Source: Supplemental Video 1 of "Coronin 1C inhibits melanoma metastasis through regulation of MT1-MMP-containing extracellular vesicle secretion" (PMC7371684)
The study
The authors delete Coronin 1C, an F-actin binding protein, in a mouse model of Pten/Braf-driven melanoma and test its role in tumour growth, cell migration and metastasis. From one such mouse they isolated a Coronin 1C-null line (Null), and made lines re-expressing Coronin 1C-GFP from it (Rescue and OE).

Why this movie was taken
It shows a spheroid of Null cells, made by the hanging droplet method over 4 days and embedded in 1 mg/mL rat tail collagen; companion movies show the Rescue and OE lines. Single greyscale panel. The Null line expresses TdTomato, which is probably the signal shown, though the paper does not say so for this movie. Each frame is a maximum intensity projection of 51 confocal planes across 200 µm. The printed clock runs from 00:00 to 15:41 (read as h:min), about 14 min per frame. The scale bar is probably 100 µm, as in the matching figure stills.

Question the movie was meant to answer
Do cells leave the spheroid and enter the surrounding collagen, and if so when, how far and how fast?

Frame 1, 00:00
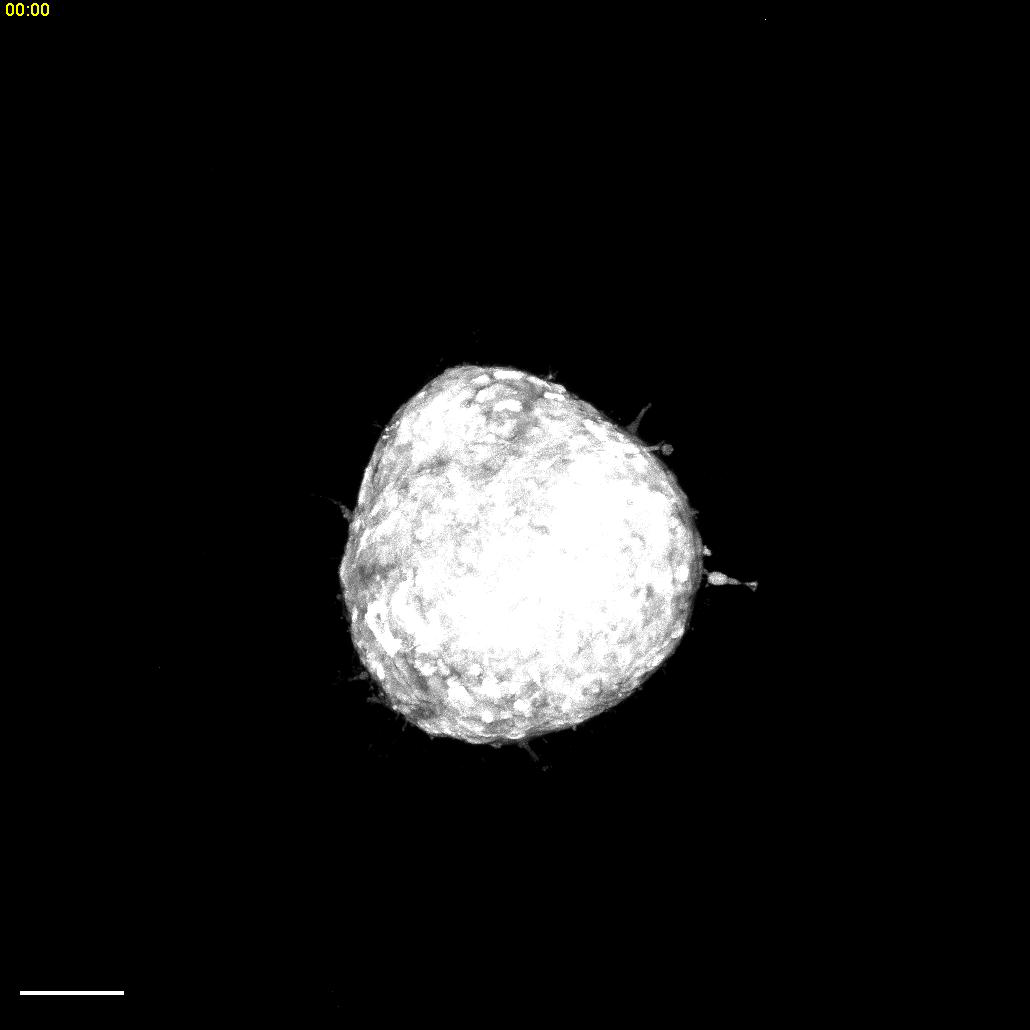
The melanoma cells have packed themselves into a compact, cohesive spheroid, held together by cell-cell adhesion and cortical tension, and are only starting to probe the collagen around it. The mass is about 350 µm across if the bar is 100 µm. Its margin is smooth, with flattened, elongated cells lying along it, which suggests a surface layer under tension.

To invade, a rim cell generally has to extend an actin-driven protrusion, grip collagen fibres through integrins, squeeze through or digest the matrix, and pull its body and nucleus forward. Coronin 1C binds F-actin and, in other cells, helps turn over Arp2/3-branched networks and influences Rac1 trafficking and matrix degradation. These cells lack it, so the experiment asks how well they can still protrude, detach and travel.

Protrusion clearly does not require Coronin 1C: several thin processes, roughly 20–50 µm long, already radiate from scattered rim cells. On one flank, a spindle-shaped cell has its body just outside the margin and a branched-tipped process pointing outward, so it is probably an early leader, though a thin tether to the spheroid cannot be excluded. The surrounding collagen, unlabelled here, is otherwise free of cells. TdTomato, the probable signal, would fill the cytoplasm and report cell shape, not actin; the saturated, projected core hides its individual cells.

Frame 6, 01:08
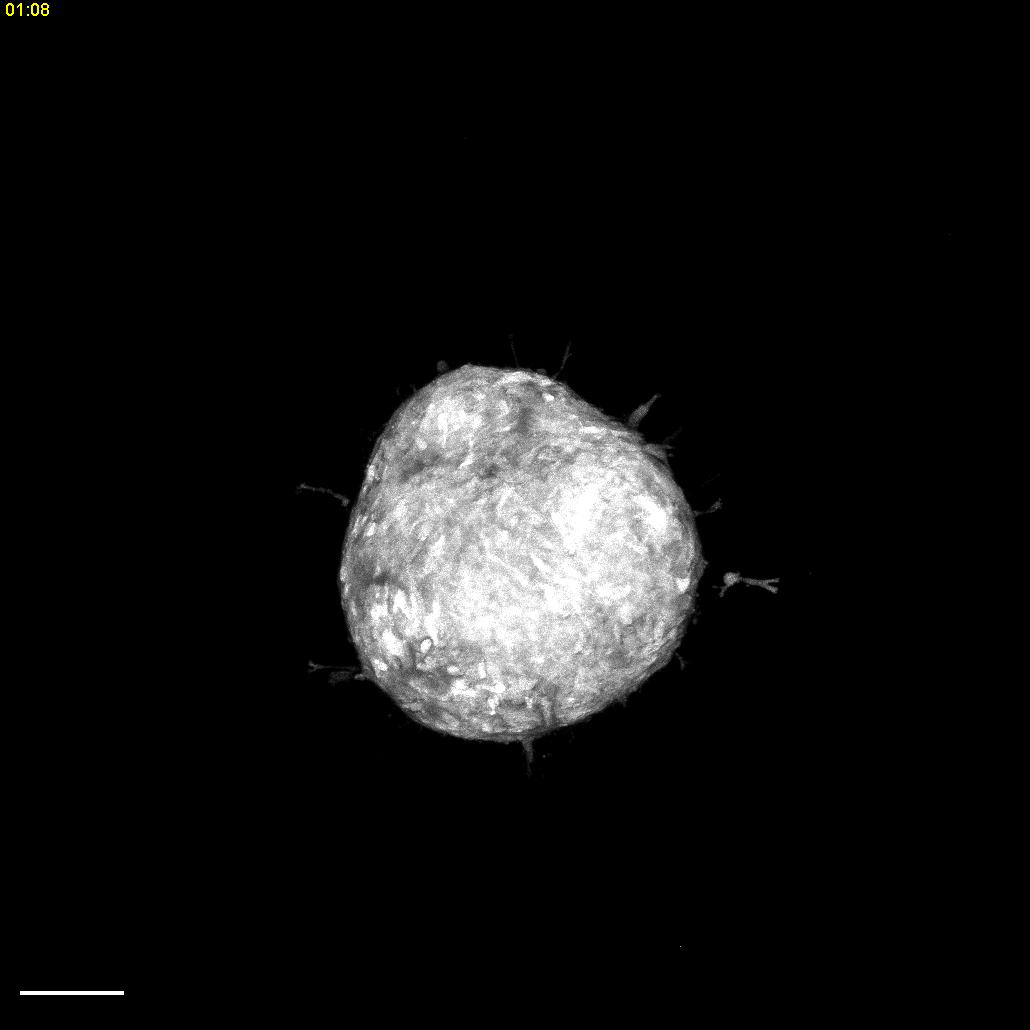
Rim cells are sending processes into the collagen at more sites and probably beginning to pull on it, but the spheroid has kept its size and smooth margin, so this is scattered single-cell probing, not collective outflow.

The early leader is the clearest case. Its front advances about 20 µm and forks, while its body rounds up and moves only 10–15 µm, mostly in the first 40 minutes. The fork probably means the front is testing two paths between fibres, with the bulky nucleus and rear lagging. From 00:27 a clear gap separates it from the rim, making true detachment more likely.

Elsewhere, a flank process lengthens to about 50 µm, and branched or thin processes grow at other rim sites. One spindle-shaped cell thickens as it pushes outward. Not every departure holds: beside the tapered end a spindle-shaped cell appears by 00:27 and stands free of the margin by 00:41, but by 01:08 only a rounded body lies back at the margin. If it is the same cell, its grip probably failed.

The dimmer core, probably bleaching, now reveals elongated cells across the spheroid.

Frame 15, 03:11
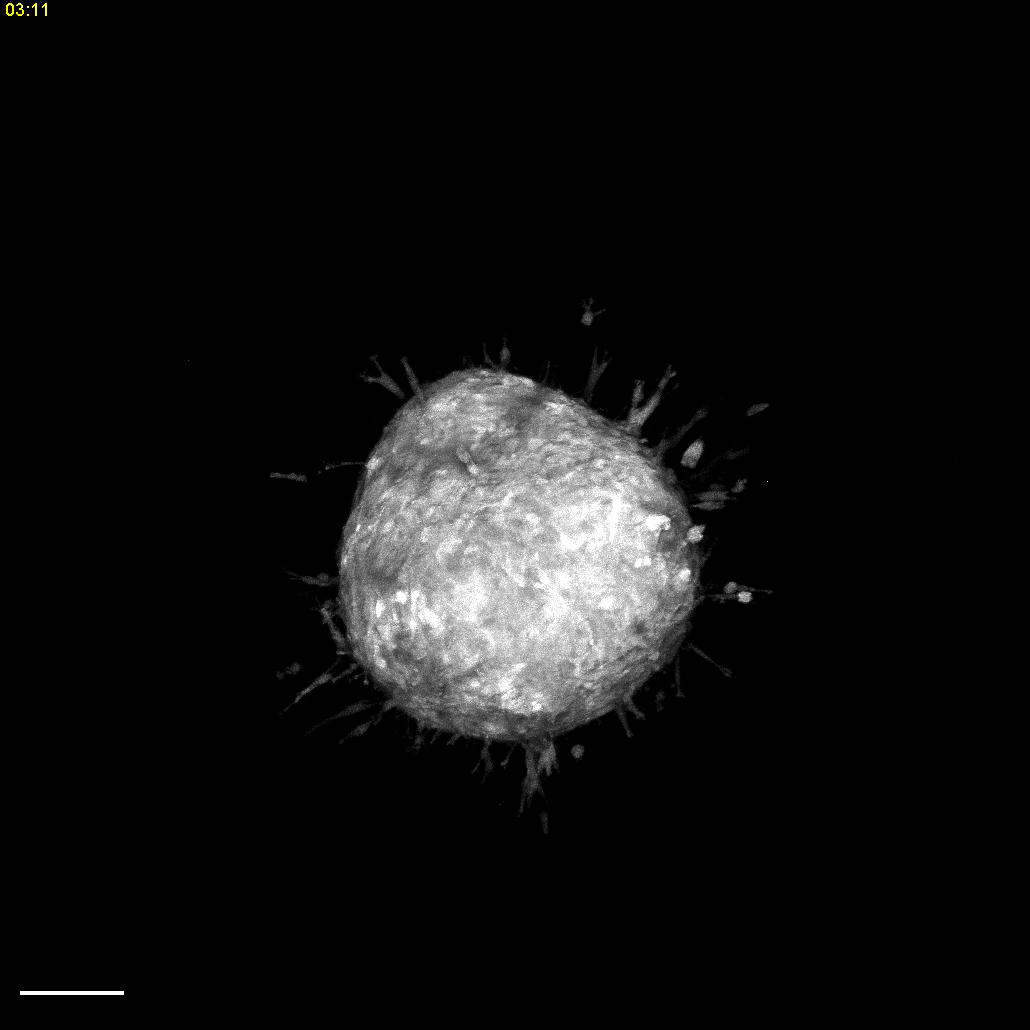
Invasion has shifted from scattered probing to outgrowth around most of the rim, and Coronin 1C-null cells now leave as individuals. Protrusions multiply from about 01:49 to 03:11, many forked. The long flank process of 01:08 becomes a free spindle by 01:35, and several more cell bodies lie beyond the margin, most just above the early leader, though projection could hide thin tethers. Loss of Coronin 1C therefore does not block detachment or matrix entry.

One cell, if its identity holds, travels about 50 µm between 01:49 and 03:11 (35–40 µm/h), pausing around 02:30, and ends roughly 100 µm out. The pause probably reflects a cycle of gripping and pulling its rear through.

The early leader, by contrast, resolves into two bodies. By 02:02 its front part stands about 50 µm ahead of the rounded rear body, either because it divided or because a second cell had been hidden along it. The front body then rounds up brightly and slips back 25–30 µm, so it has lost its hold or is dividing or dying. The rear body sends its own process past it. From about 01:49 a rim cell extends along the same line and reaches the rear body, probably a follower using its path.

The core keeps its size, so few cells have left.

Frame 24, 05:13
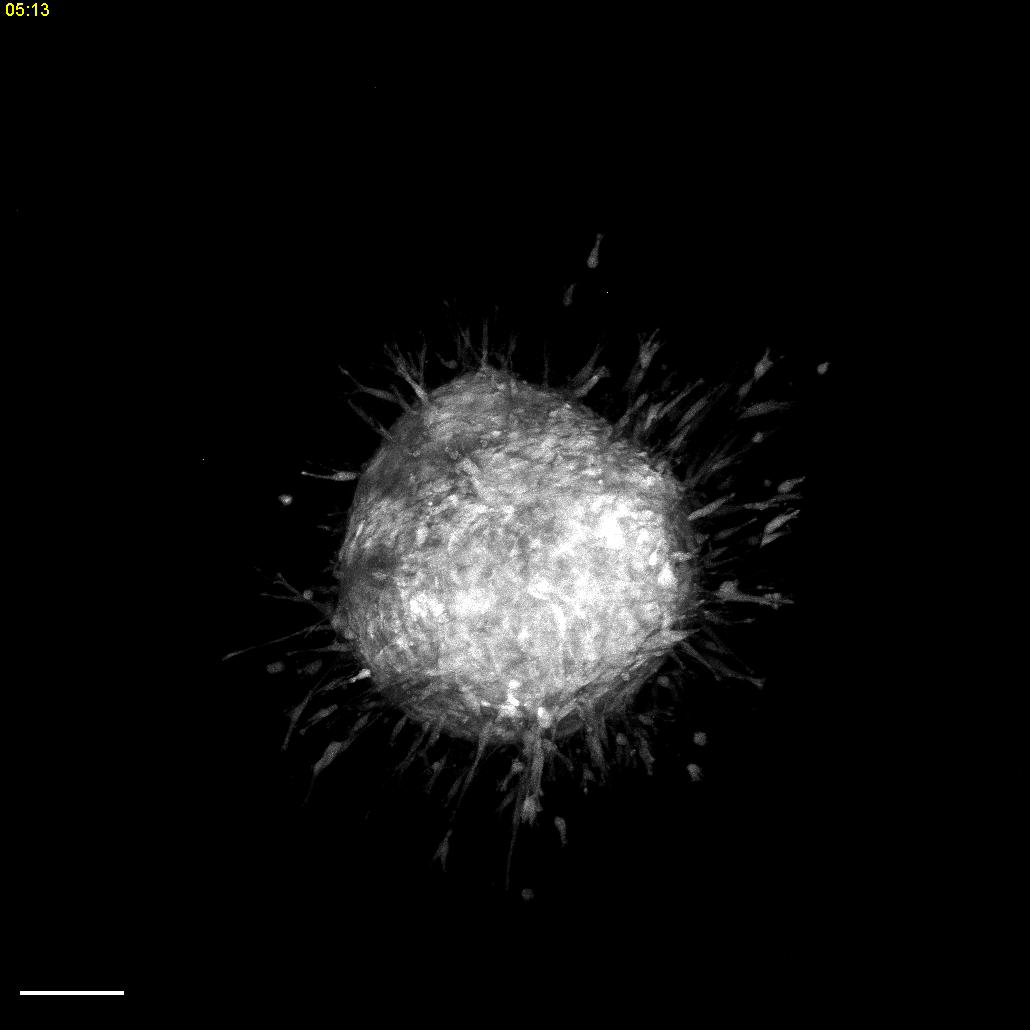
Invasion is now spreading around nearly the whole rim. Spindle-shaped Coronin 1C-null cells line up radially, most densely on the flank above the early leader. Cells probably follow collagen fibres pulled taut by traction, though an outward chemical gradient could give the same pattern.

Several pioneers keep moving. The cell tracked earlier covers another 75 µm or so (35–40 µm/h), ending about 170 µm from the rim. Another, at the opposite pole from the tapered end, gains about 70 µm but slows after 04:19, ending near 145 µm. The pioneer beyond the tapered end shows the cycle of movement most clearly: its front extends for over an hour while its body stays almost still, then after about 04:33 the rear comes in and the body advances, about 60 µm in all. This fits grip-and-pull.

Progress is not universal. One flank cell rounds up by 03:52, then drifts about 20 µm back toward the spheroid, probably having lost grip. On the early leader's track the bright rounded body shrinks and breaks into small beads between 03:25 and 04:33, so that cell probably died, while a dimmer neighbour passes it and reaches about 20 µm farther than the track's front at 03:11.

The outer edge of the core barely shrinks, so most cells remain inside, or division offsets departures.

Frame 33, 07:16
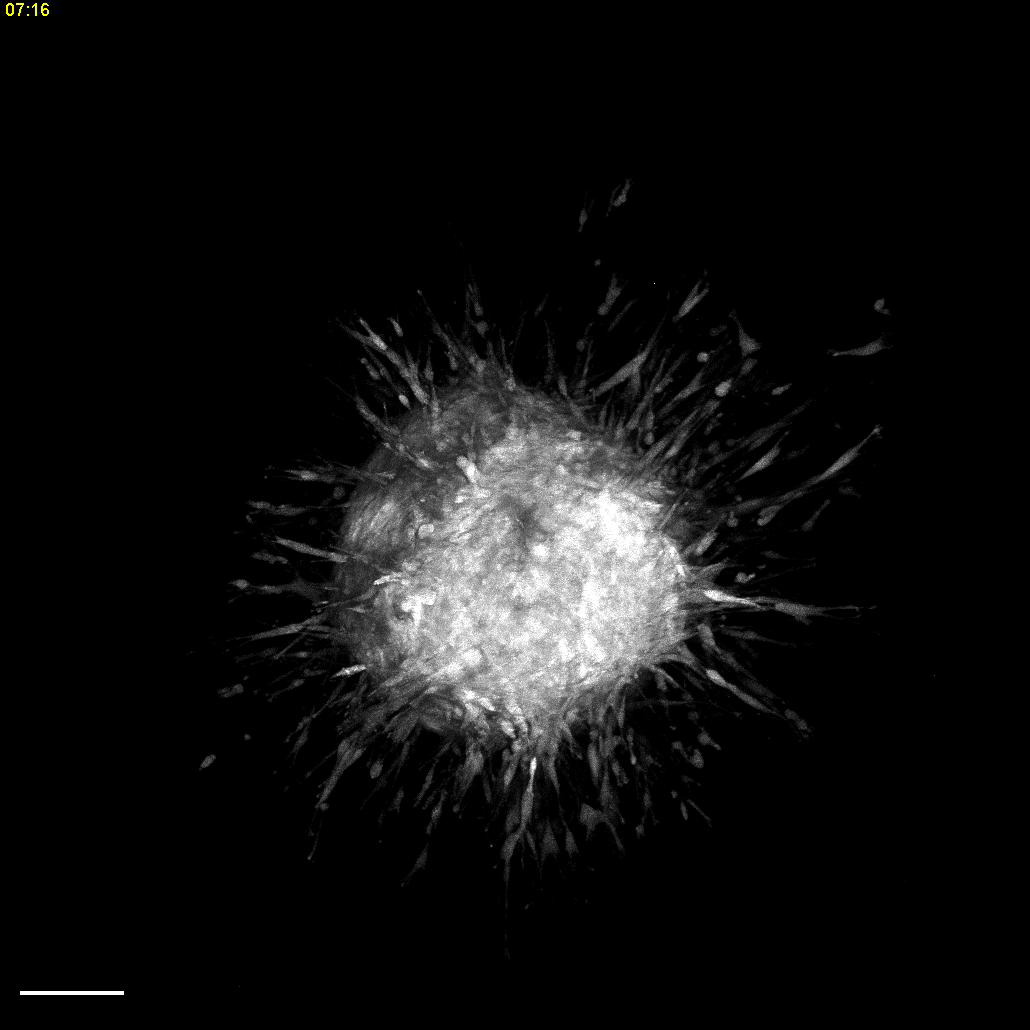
Coronin 1C-null cells now invade from the whole circumference, with the once sparse flank opposite the early leader bristling with radial spindle cells. Several cells sit in file behind the leaders, including on the early leader's flank, where the front gains about 80 µm. Followers probably use tracks that leaders opened or aligned in the collagen; contacts between them can't be resolved in projection.

The pioneers keep their pace. The tracked cell gains about 80 µm (near 40 µm/h), slowing around 06:00–06:35 before advancing again, and ends roughly 250 µm from the rim. Two cells beyond the tapered end move about 70–85 µm outward and stay separate. The flank cell that had rounded up and slipped back moves out again by some 25–30 µm, so rounding can be a reversible pause. At the opposite pole the pioneer fades from view after about 06:08, perhaps leaving the imaged depth, while a thin process there extends about 60–70 µm.

The tapered end dims, mostly before 06:08, and then its outer edge frays and draws in by 15–20 µm. The surface layer is probably thinning and loosening as cells move out, though a change in depth could also dim it. The core is otherwise nearly unchanged in size, so it remains a large reservoir.

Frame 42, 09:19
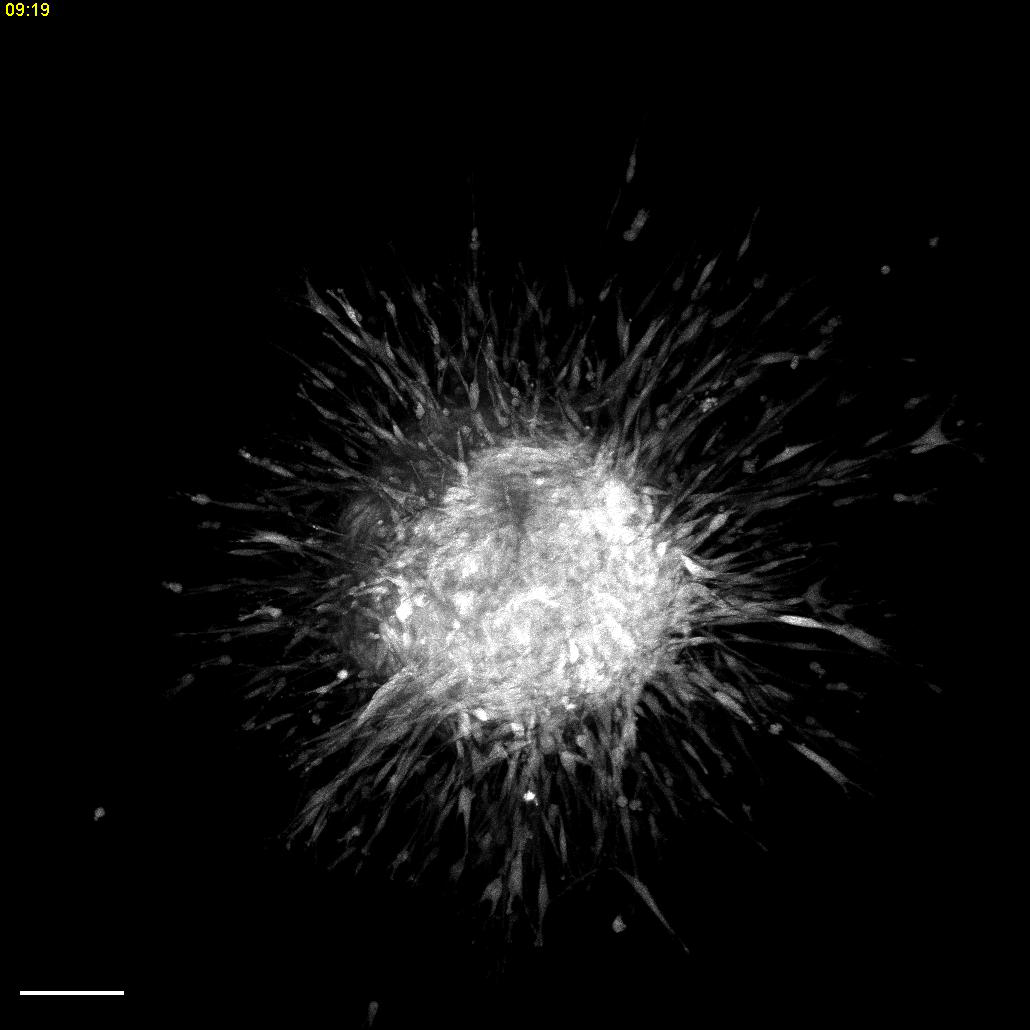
Invasion has thickened into a nearly continuous corona of radial spindle cells, and the spheroid is now visibly feeding it. The dim outer layer draws back about 15 µm at the tapered end and about 40 µm on its shoulder opposite the early leader, with outgoing cells where the edge had been. Departure probably outpaces division there, though a change in imaged depth could contribute.

Some isolated cells are the fastest. One on the lower rim travels about 145 µm (roughly 70 µm/h), ending near 275 µm out. Another, on the flank opposite the early leader, covers about 110 µm, mostly after 08:11, with a compact body. Shedding neighbours and elongated adhesions may speed them, so Coronin 1C loss does not cap speed at 40 µm/h.

The cell tracked from the start stops being a single body: it rounds up at about 07:44, and by 08:25 two compact bodies have parted. It probably divided, though two overlapping cells could look the same. One body moves another 35 µm outward by 09:19 while the other stays behind, so invaders may add to their own number in the collagen.

Beyond the tapered end, the lead cell slows after about 08:25 while another closes in along nearly the same line, probably using its track.

Above the early leader, a rounded cell stays put and breaks into small bodies by 09:19, probably apoptosis.

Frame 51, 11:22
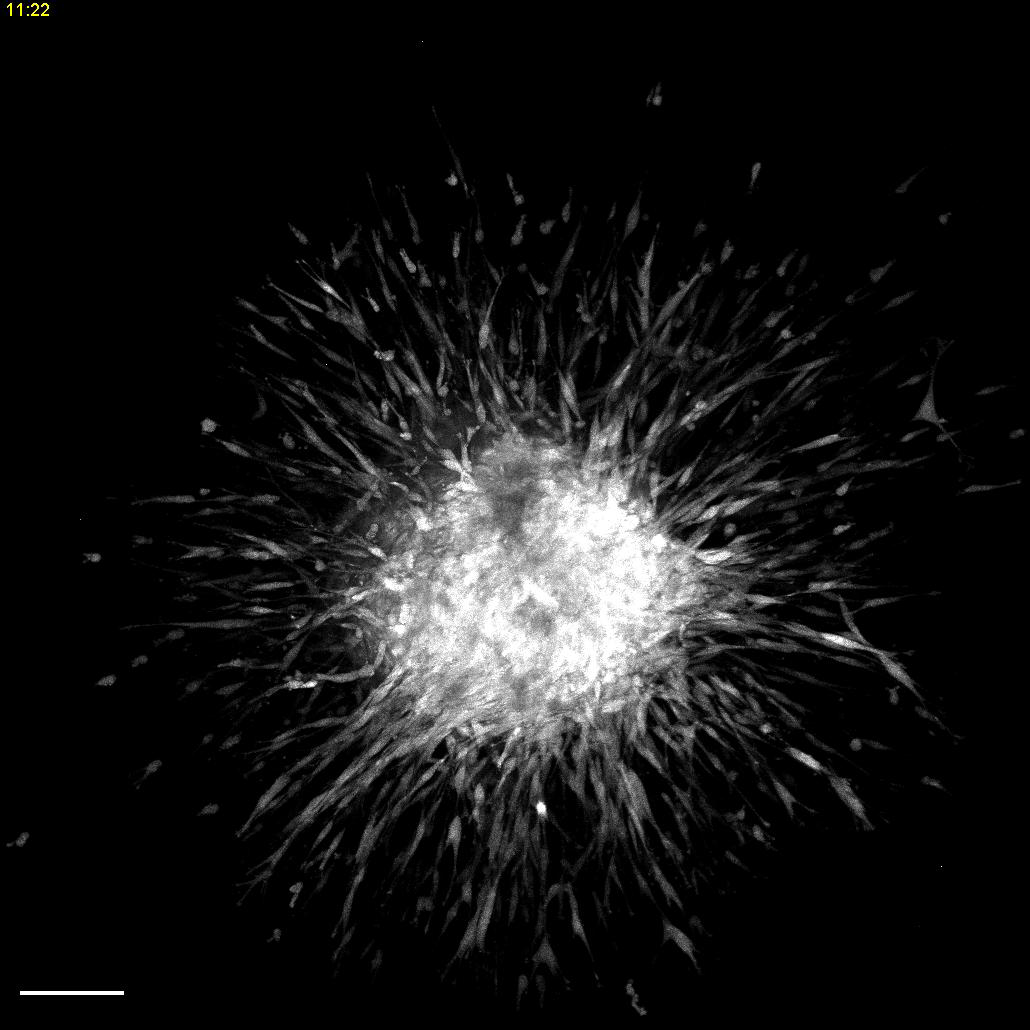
Coronin 1C-null cells keep streaming out, and the corona's front moves 40–80 µm farther on most sides, so invasion has not reached a plateau. Behind it, the tapered end is coming apart: its band of margin-parallel cells gives way to a ragged edge of radial spindles, suggesting that surface cells turn outward as cohesion is lost. The dense core still holds many cells.

Beyond the tapered end, the probable lead cell resumes, gaining about 70 µm (near 35 µm/h) and ending about 285 µm beyond the original margin, so its earlier slowing was a pause. The compact cell opposite the early leader covers about 80 µm, pausing around 10:00–10:41, then advancing fast, which again fits grip-and-pull cycles. In contrast, a star-shaped cell far out on the early leader's flank makes almost no outward progress, probably because its arms pull in competing directions. Directed travel therefore seems to need one dominant front, which most null cells sustain. The fast lower-rim cell has left the field, so final distances will be underestimated.

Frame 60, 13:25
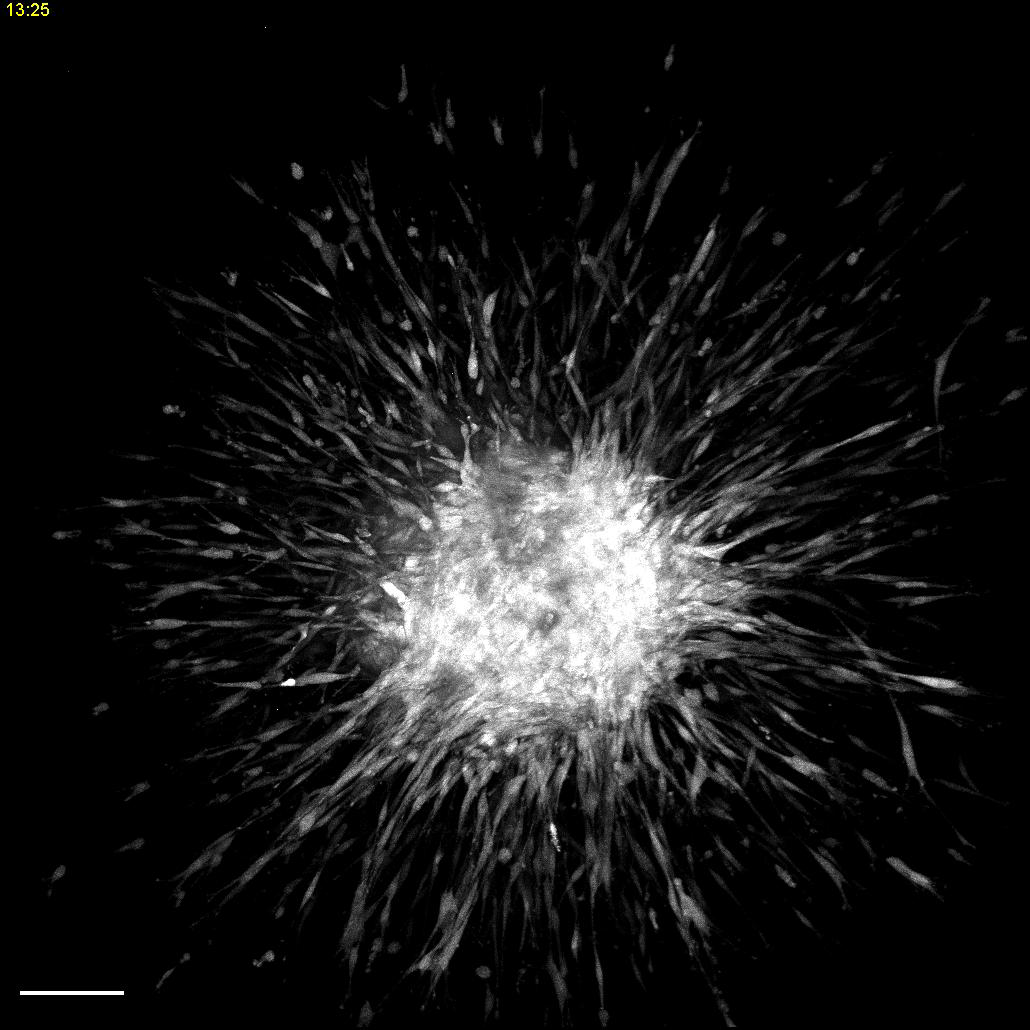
Coronin 1C-null cells keep moving out, but the corona widens less than in the two hours before: its front gains about 40 µm around most of the rim (near 20 µm/h) and 60–80 µm on a few sides. Leaders outrun this average because the front's edge keeps being filled by slower cells. The core draws in about 10 µm at the tapered end and hardly moves on the flank opposite the early leader, so most of the dense mass remains.

Individual cells differ mainly in how long they pause. The outermost cell on the upper side holds until about 12:17, then advances some 35 µm. A bright spindle below the star-shaped cell moves about 100 µm (near 50 µm/h), while its neighbour veers away and forks its front, probably choosing between fibres.

The star-shaped cell drops its side arm by 11:49 and becomes a spindle with one long rear process. Its front then wavers until about 12:57 before lengthening, about 65 µm over the interval, and its body follows about 40 µm, oblique to the radial direction. This supports the need for one dominant front, but shows that local fibres may also set its heading.

A bright compact cell on the lower side becomes lumpy by 11:49 and stretches into a chain of beads by 13:11 as it shifts about 20 µm outward. It is probably dying, perhaps being carried by its neighbours.

